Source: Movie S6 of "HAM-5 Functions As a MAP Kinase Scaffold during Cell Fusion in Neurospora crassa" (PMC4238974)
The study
The authors study how genetically identical cells of the filamentous fungus Neurospora crassa grow towards each other and fuse, both as germinating spores (germlings) and as hyphae in a colony. They tag HAM-5, a protein already known to be needed for fusion, with GFP and film where it is in living cells.

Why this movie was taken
It follows HAM-5-GFP in a network of hyphae around a site where two hyphae are fusing. Hyphae are divided into compartments by septa, which have a pore. Left panel: brightfield. Right panel: GFP fluorescence (green, HAM-5-GFP) of the same field. The strain is not named in the caption; the paper says HAM-5-GFP is driven by the tef-1 promoter unless stated otherwise. Imaging was on a spinning disk confocal microscope. There are 66 frames over about 11 min, so about 10 s apart; the printed clock reads h:min:s. No scale bar is visible in the frames.

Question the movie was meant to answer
Where is the HAM-5-GFP signal in the hyphae around a fusion site, and does it change over time in the different parts of the network?

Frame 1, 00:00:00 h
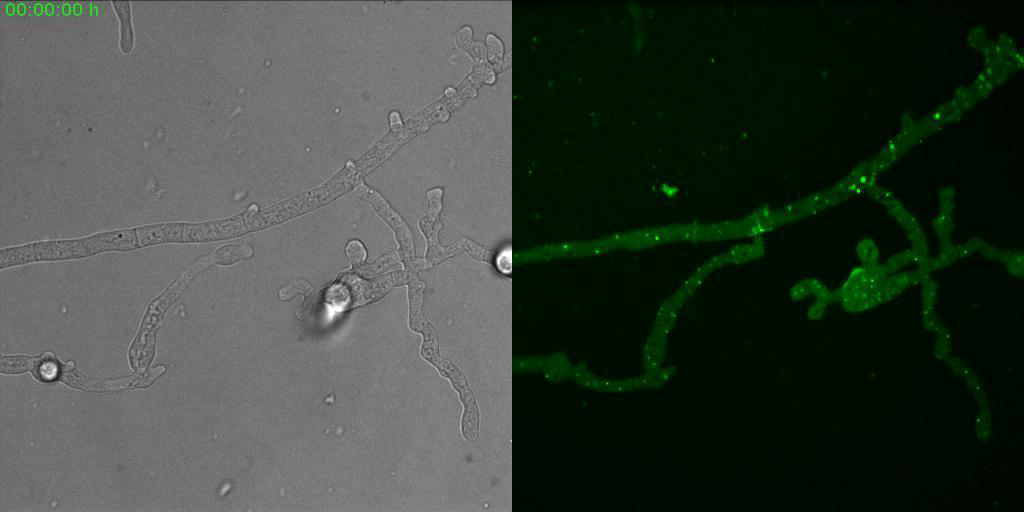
Neurospora crassa builds its colony as a network of tubular hyphae, divided by septa whose pores normally let cytoplasm and organelles pass between compartments. Hyphae in the colony also grow towards one another and fuse, so that nutrients, nuclei and signals can be shared. Other work ties this to the MAK-2 MAP kinase pathway, in which HAM-5 is thought to act as a scaffold; in paired germlings, MAK-2 pathway proteins come and go at the facing tips over minutes. This movie asks whether HAM-5 behaves similarly in mature hyphae, and whether compartments of the network differ. Because tef-1 probably drives expression steadily, quick local changes should mainly reflect movement or assembly of the protein.

At the start, HAM-5-GFP fills the cytoplasm of all the hyphae diffusely, with scattered small puncta. A hypha rising from below meets the wide trunk hypha through a short, narrow bridge, and HAM-5 is concentrated on the trunk side of that contact, as expected for an active fusion site. Whether the wall there has already opened cannot be judged. HAM-5 also forms bright puncta where a side branch leaves the trunk, possibly at a septum, while the swollen cell bearing short branches, perhaps a germinated spore, carries many dimmer ones.

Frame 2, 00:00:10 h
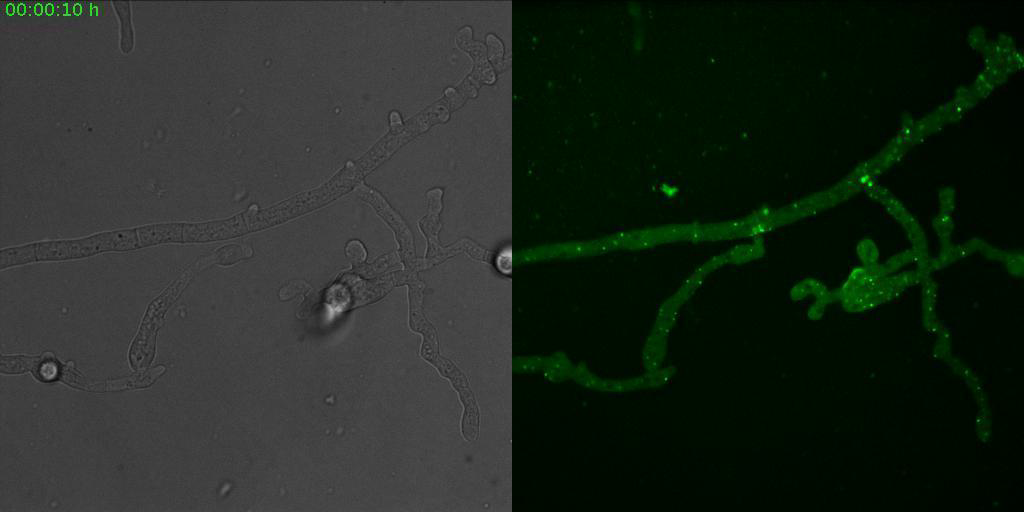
HAM-5 holds its place at the fusion site while the smaller puncta rearrange within 10 s. The cluster where the bridge meets the trunk persists, so the protein is probably anchored or continually replenished there. Elsewhere, the puncta change position along the trunk and in the thin lower branch, and the scattered spots at the base of the side branch now appear as a tighter cluster. They are probably small mobile assemblies, carried by cytoplasmic flow or motors, though some could be forming, dissolving or shifting in depth; at this interval individual spots cannot be followed with confidence. The diffuse pool looks unchanged, and no compartment has clearly gained or lost HAM-5. The hyphae have not visibly grown; the darker brightfield is only a change in illumination.

One refinement to the earlier note: a faint septum appears to cross the trunk right beside the bridge, so part of the HAM-5 there may sit at the septum rather than at the contact itself.

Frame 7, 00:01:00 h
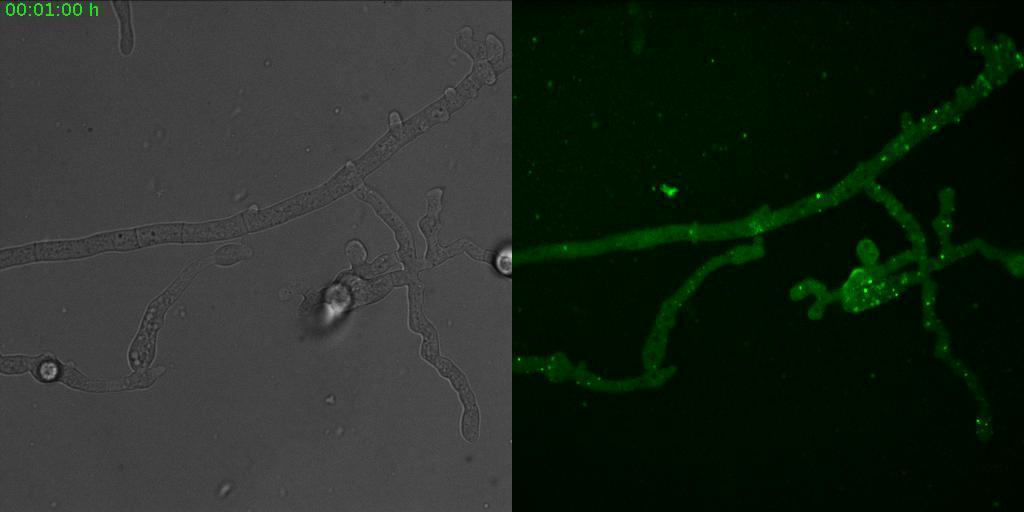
HAM-5 assemblies are now behaving differently from one compartment to the next. By 0:50–1:00 the trunk on the far side of the bridge septum, away from the side branch, has lost nearly all its puncta and is almost evenly diffuse, whereas the trunk on the branch side keeps bright, shifting puncta. In the swollen cell, HAM-5 puncta become brighter and coarser. Bleaching alone would not produce opposite changes in the same field. The cleared stretch itself spans further septa, so neighbouring compartments can also disperse HAM-5 together; movement out of the focal plane could contribute.

At the fusion site the cluster dims by roughly 40%. Weak HAM-5 lines remain there and at the next septum along the trunk, supporting a septal contribution.

The cluster at the side-branch base was not septum-bound, as I had suggested: it moves along the trunk, away from the bridge, by about one trunk width in each of the first two 10 s steps and then more slowly. A second group ahead of it advances and slows in parallel, which fits cytoplasmic flow or shared transport. The hyphae around the fusion site show no clear growth, while the tip of a separate hypha entering at the upper edge advances slightly.

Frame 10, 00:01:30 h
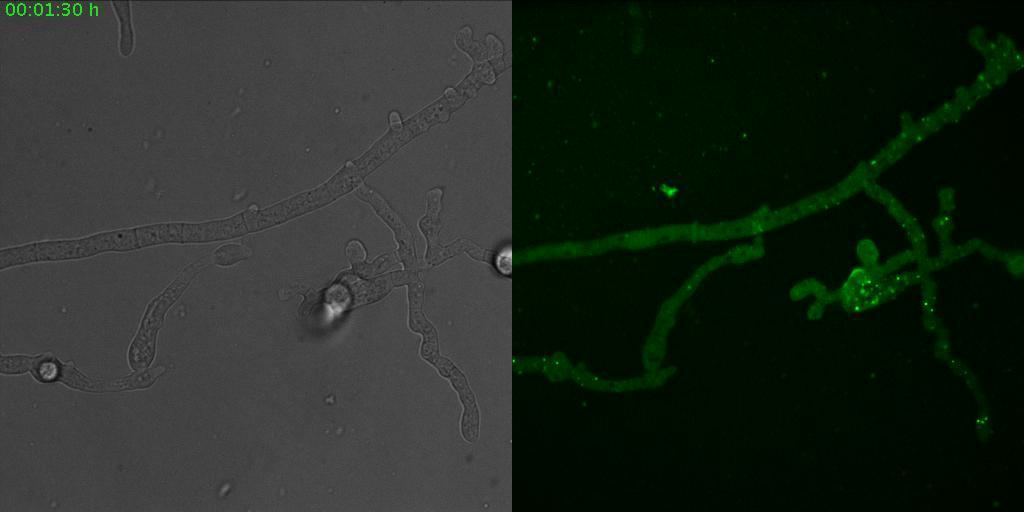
The trunk compartment between the bridge and the side branch is now losing its HAM-5 assemblies, as the trunk beyond the bridge septum did earlier. Its puncta are still numerous at 1:10, with the brightest near the branch base, but those left are small and dim by 1:20, and the stretch is almost evenly diffuse by 1:30. The brightest one does not simply dissolve: similar bright spots lie at the branch at 1:20 and past it at 1:30, so transport away from the bridge removes some assemblies while others disperse. Past the side branch, the trunk keeps puncta, though fewer bright ones. Meanwhile, the swollen cell keeps its coarse puncta and the thin lower branch has a few bright ones, so general bleaching is an unlikely cause.

The staggered timing fits compartments losing their assemblies out of step. Local MAK-2 activity could set this timing, because other work finds that HAM-5 puncta can form without MAK-2 but then fail to disperse (PMC4239118); nothing here reports MAK-2 itself.

At the fusion site, HAM-5 stays as a weak signal with a few fine puncta at 1:10, with no renewed strong recruitment. The faint line at the next septum persists, so this pool seems more stable than the mobile puncta. No growth is visible.

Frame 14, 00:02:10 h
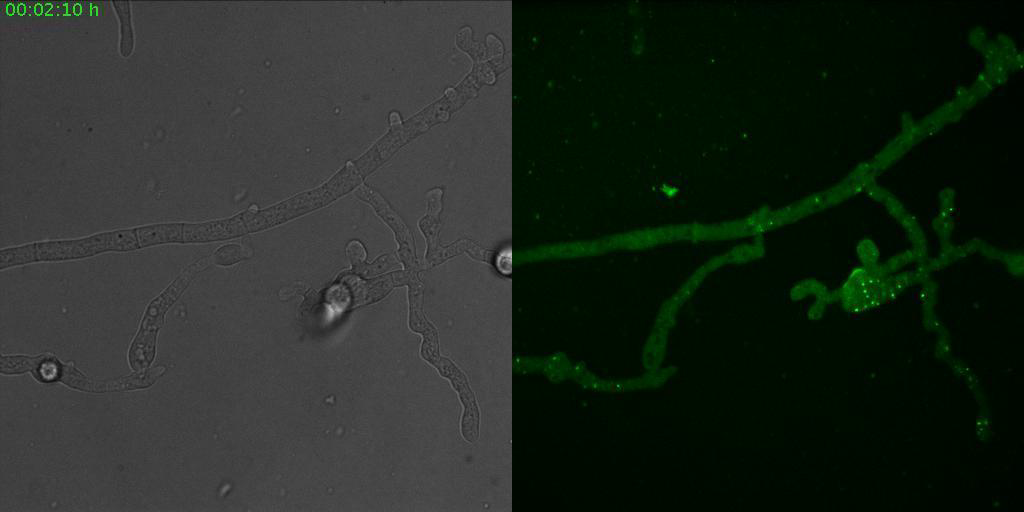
HAM-5 assemblies are now thinning out in the trunk past the side branch as well, so the loss of puncta has reached a third stretch of the trunk. Puncta are still numerous there at 1:40, sparser by 1:50, and by 2:10 only a few remain near the branch, with more toward the far branched end. Disassembly or transport toward that end could each explain this.

The stretch between the bridge and the side branch does not regain a dense population, but isolated brighter puncta appear there, including short streaks at 2:00 that suggest moving assemblies. This may be traffic through the stretch or an early return of assembly; the difference is too small to decide.

The swollen cell keeps many bright, rearranging puncta, and the thin lower branch keeps a few, so compartments remain out of step. At the fusion site and the next septum along the trunk, HAM-5 remains weak but persistent, with no strong renewed recruitment. No growth is visible.

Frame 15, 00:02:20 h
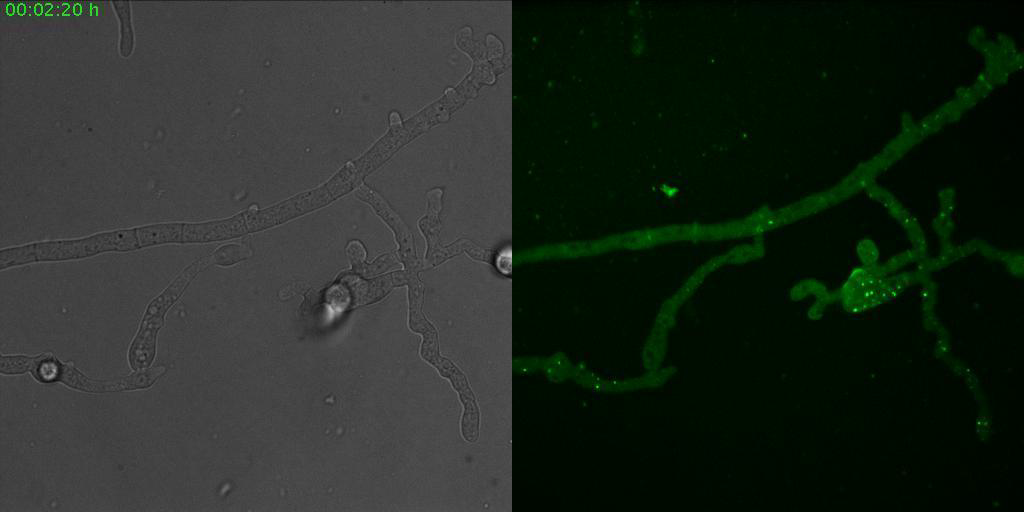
HAM-5 stays mostly dispersed in the trunk, and the few puncta left between the bridge and the side branch do not build into a new population. The isolated punctum midway along this stretch is gone within 10 s, while a brighter one now lies just on the branch side of the bridge. This favours brief passage or short-lived assembly over the early return I raised before, although one interval cannot show whether it is the same particle.

The side branch itself carries several distinct puncta along its length, and the swollen cell keeps many bright ones in a new arrangement, so assemblies persist there while the neighbouring trunk is nearly diffuse.

By contrast, HAM-5 holds its place as a faint line across the trunk near its far branched end, probably another septum, and remains weak at the fusion site. This again suggests a septal pool that turns over or moves less than the cytoplasmic puncta. No growth is visible.

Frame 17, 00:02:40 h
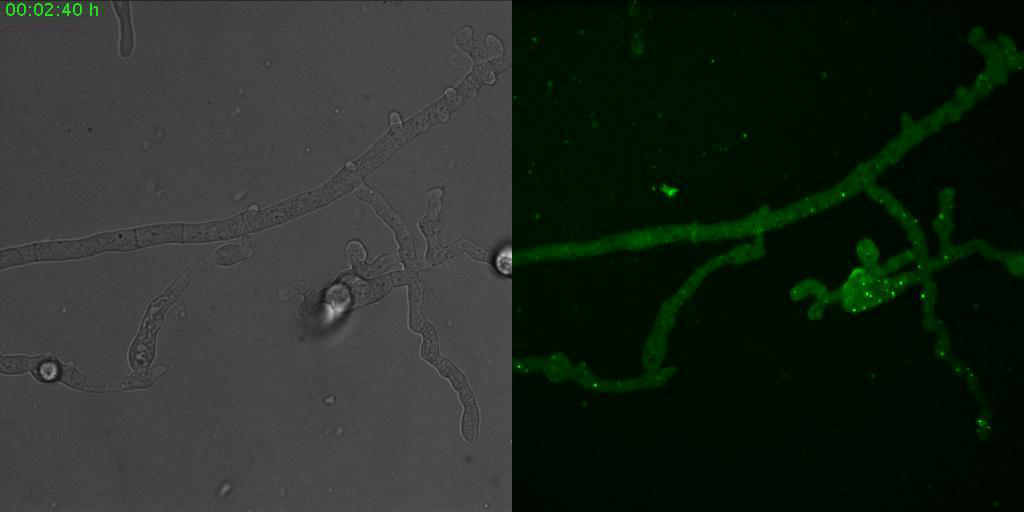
HAM-5 stays dispersed along most of the trunk, and the few puncta between the bridge and the side branch look more like traffic than renewed assembly. The bright punctum beside the bridge at 2:20 is matched by one farther along at 2:30 and another farther again at 2:40, in steps of slightly more than a trunk width, while one or two others lie near the branch. The direction, away from the bridge, is that of the bright clusters seen earlier, and the number present is no higher than around 2:00. Particle identity cannot be proved at this interval.

Past the branch only stray puncta remain, so the loss there is nearly complete. The body of the swollen cell still carries many puncta, but they are now fewer and weaker than around 1:40, while its diffuse signal rises slightly, so HAM-5 is probably beginning to disperse there too. The thin lower branch keeps its puncta, including a small group at its tip.

HAM-5 persists weakly where the bridge meets the trunk and as a line at the next septum, without strong recruitment. No growth is visible.

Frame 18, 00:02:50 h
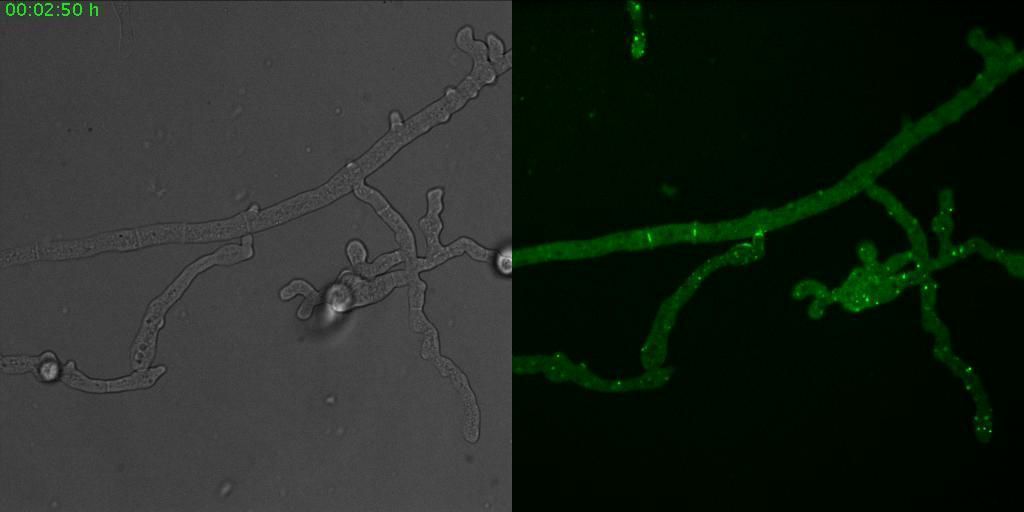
HAM-5 now marks the fusion contact and the nearby septa, but the focal plane shifted in this interval (the curled branches of the swollen cell sharpen in brightfield as the hypha at the upper edge fades), so much of this may be newly visible rather than newly recruited.

A compact HAM-5 cap sits where the bridge meets the trunk, and an arc lines the swollen end of the rising hypha, which also shows many puncta. Brightfield shows a septum crossing the trunk exactly at the bridge, but no HAM-5 line spans it in this plane, so the cap probably belongs mainly to the contact, weakening my earlier suggestion of a septal contribution.

Two septa beyond the bridge carry short, bright HAM-5 lines at mid-width, probably around their pores; other work also finds HAM-5 at septal pores (PMC4239118). The trunk stays largely diffuse, without bright puncta near the side branch, so no renewed assembly is evident there. Puncta persist in the side branches and swollen cell, and appear at the tip of the upper-edge hypha. No growth is visible.

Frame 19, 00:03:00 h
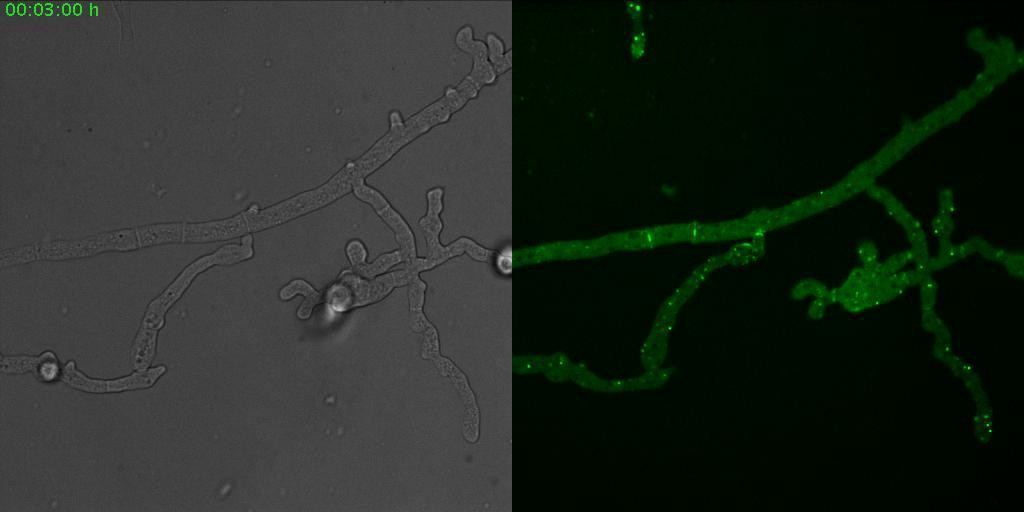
HAM-5 stays in place at the fusion contact and the two nearby septa while the cytoplasmic puncta rearrange around them. The focus looks unchanged over these 10 s, so this comparison is cleaner than the last. The cap where the bridge meets the trunk, the arc in the swollen end of the rising hypha and the short lines at the septa all persist, suggesting HAM-5 held or continually replaced at these sites.

The rising hypha carries somewhat more distinct puncta, both around the arc and farther back, while the trunk it contacts stays largely diffuse with only a few fine puncta. The two partners therefore differ in HAM-5 assembly at this moment. A short lag between them would produce this whether or not a pore has opened, so it does not test cytoplasmic mixing.

In the swollen cell, fewer bright puncta remain in the body and two stand out in its short upper branch, perhaps through redistribution; one interval cannot separate this from turnover. No growth is visible.

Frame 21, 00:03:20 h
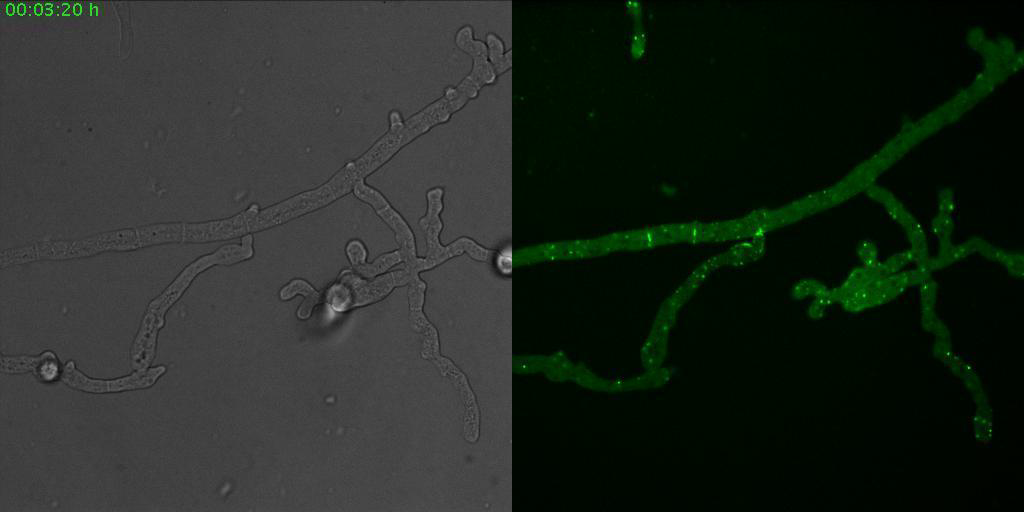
HAM-5 assemblies are reappearing in the trunk beyond the bridge, on the side away from the side branch, which was the first stretch to lose them, by 1:00. Fine puncta are sparse there at 3:00, clearer at 3:10 and scattered along the stretch on both sides of the two marked septa by 3:20. The trunk past the side branch, which cleared last, is still almost fully diffuse. First to lose and first to regain is what repeated cycles of assembly and dispersal, out of step between compartments, would produce. One return does not establish a rhythm, but the focus is steady over these 20 s, so it is probably real.

Between the bridge and side branch, only a few puncta come and go. In the swollen cell, HAM-5 puncta become brighter in the short upper branch and curled branches, while the body does not regain the bright population it had before 2:40.

HAM-5 persists at the fusion contact and in the arc of the rising hypha. The lines at both septa brighten by 10–20% as the trunk around them regains puncta, so the septal pool may respond with its compartment rather than stay constant. No growth is visible.

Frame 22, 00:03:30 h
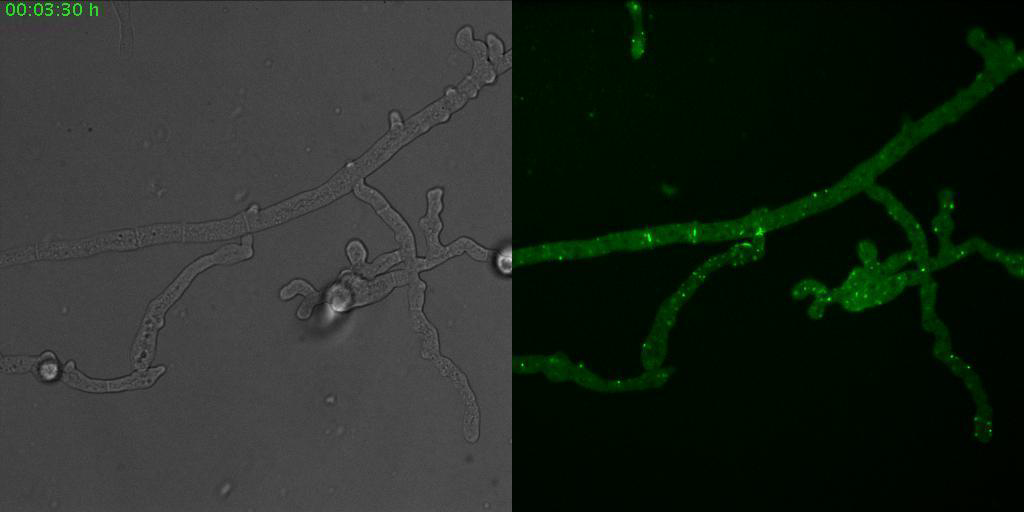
HAM-5's return in the trunk beyond the bridge has not built up further. Fine puncta remain along that stretch, but they are fewer and dimmer beyond the two marked septa, with a few small ones gathered next to the bridge. The cycle I suggested at 3:20 is therefore not strengthened, though 10 s is too short to reject it and small depth changes could hide spots.

Between the bridge and the side branch, a pair of puncta stays in nearly the same place and looks brighter. If these are the same assemblies, they are briefly tethered or slow-moving rather than swept along by flow. The swollen cell keeps many puncta, but its short upper branch loses its bright ones, so local turnover or movement is fast there.

HAM-5 persists at the fusion contact, the arc and both septa. The rising hypha is rich in puncta and the trunk just beyond the bridge keeps its sparse new ones, whereas the trunk past the side branch remains diffuse. The fusion partner thus resembles the neighbouring trunk more than distant trunk compartments resemble each other. No growth is visible.

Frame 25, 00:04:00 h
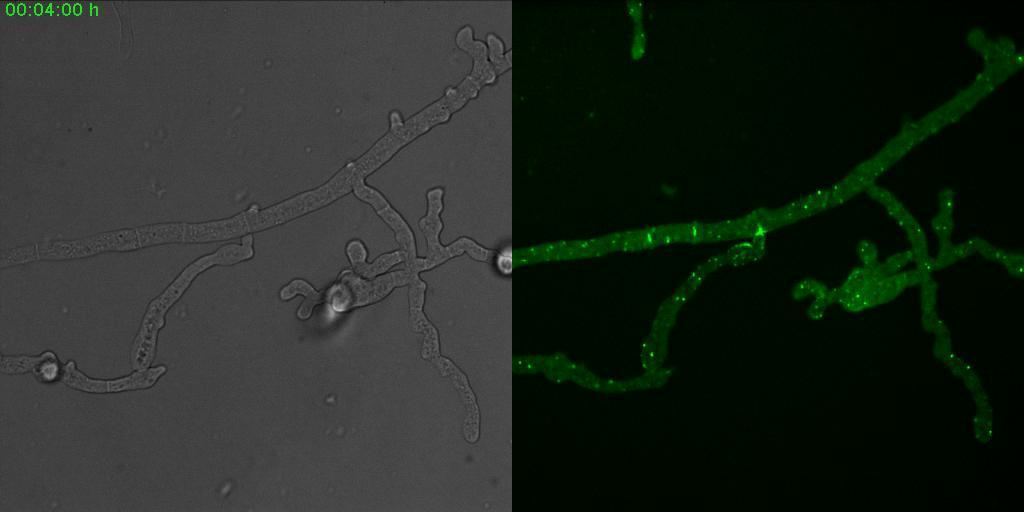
HAM-5 is reassembling into puncta in the trunk on both sides of the bridge, which supports the return I suggested at 3:20 and doubted at 3:30. Beyond the bridge, puncta become more numerous from 3:40 and stay so through 4:00, both between the two marked septa and past them. The stretch between bridge and side branch also gains more and brighter spots, and its diffuse signal falls slightly, as expected if the puncta form from the local soluble pool; the same exchange is known in germlings (PMC4239118). The trunk past the branch, the last to clear, remains nearly diffuse. Reappearance in roughly the order of loss fits cycles offset between compartments, though transport along the trunk could contribute.

The rising hypha keeps its puncta, with fewer, coarser ones midway and several bright ones near its base, so the partners now differ less. In the swollen cell's body, puncta remain finer and dimmer than before 2:40, so it is dispersing while the trunk assembles.

HAM-5 at the fusion contact and septa is slightly brighter, and the arc persists. No growth is visible around the fusion site.

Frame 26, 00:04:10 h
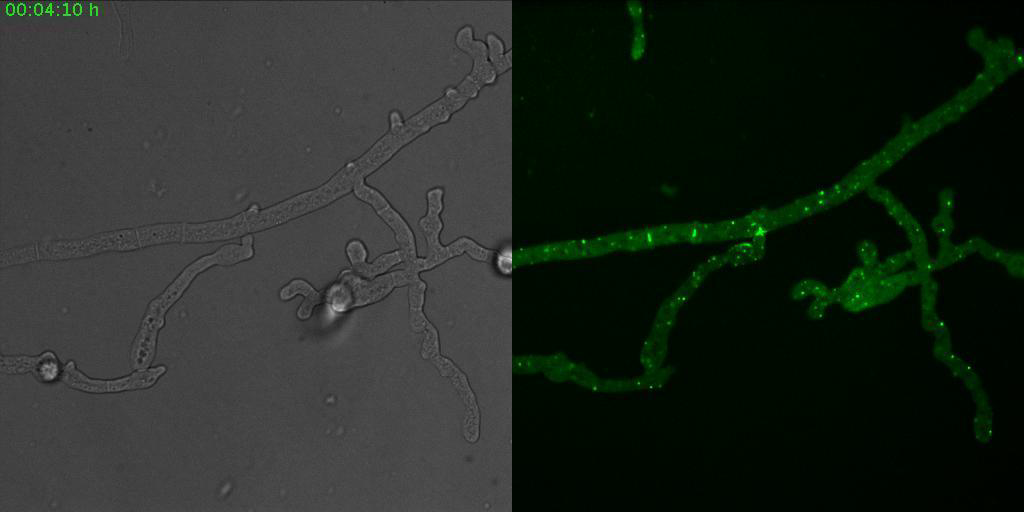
HAM-5 assemblies are holding in the trunk between the bridge and the side branch, so the return there is sustained for another 10 s. Several of the bright puncta sit almost where they were at 4:00, one between them has brightened, and finer ones lie closer to the branch. Such stationary spots argue against bulk flow over this interval and favour local assembly, perhaps on a tether. Past the branch the trunk remains nearly diffuse, with only a few faint spots.

At the fusion contact the HAM-5 cap persists, and fine puncta now extend from it across the trunk to the small bump on the opposite side. They could be new assemblies at the septum thought to lie there, which would partly revive the septal contribution I discounted at 2:50, but one frame cannot settle this.

In the rising hypha, a pair of puncta midway stays put while bright ones near the base dim and others appear in the hypha it joins, through movement or turnover. The arc and septal lines persist, and no growth is visible.

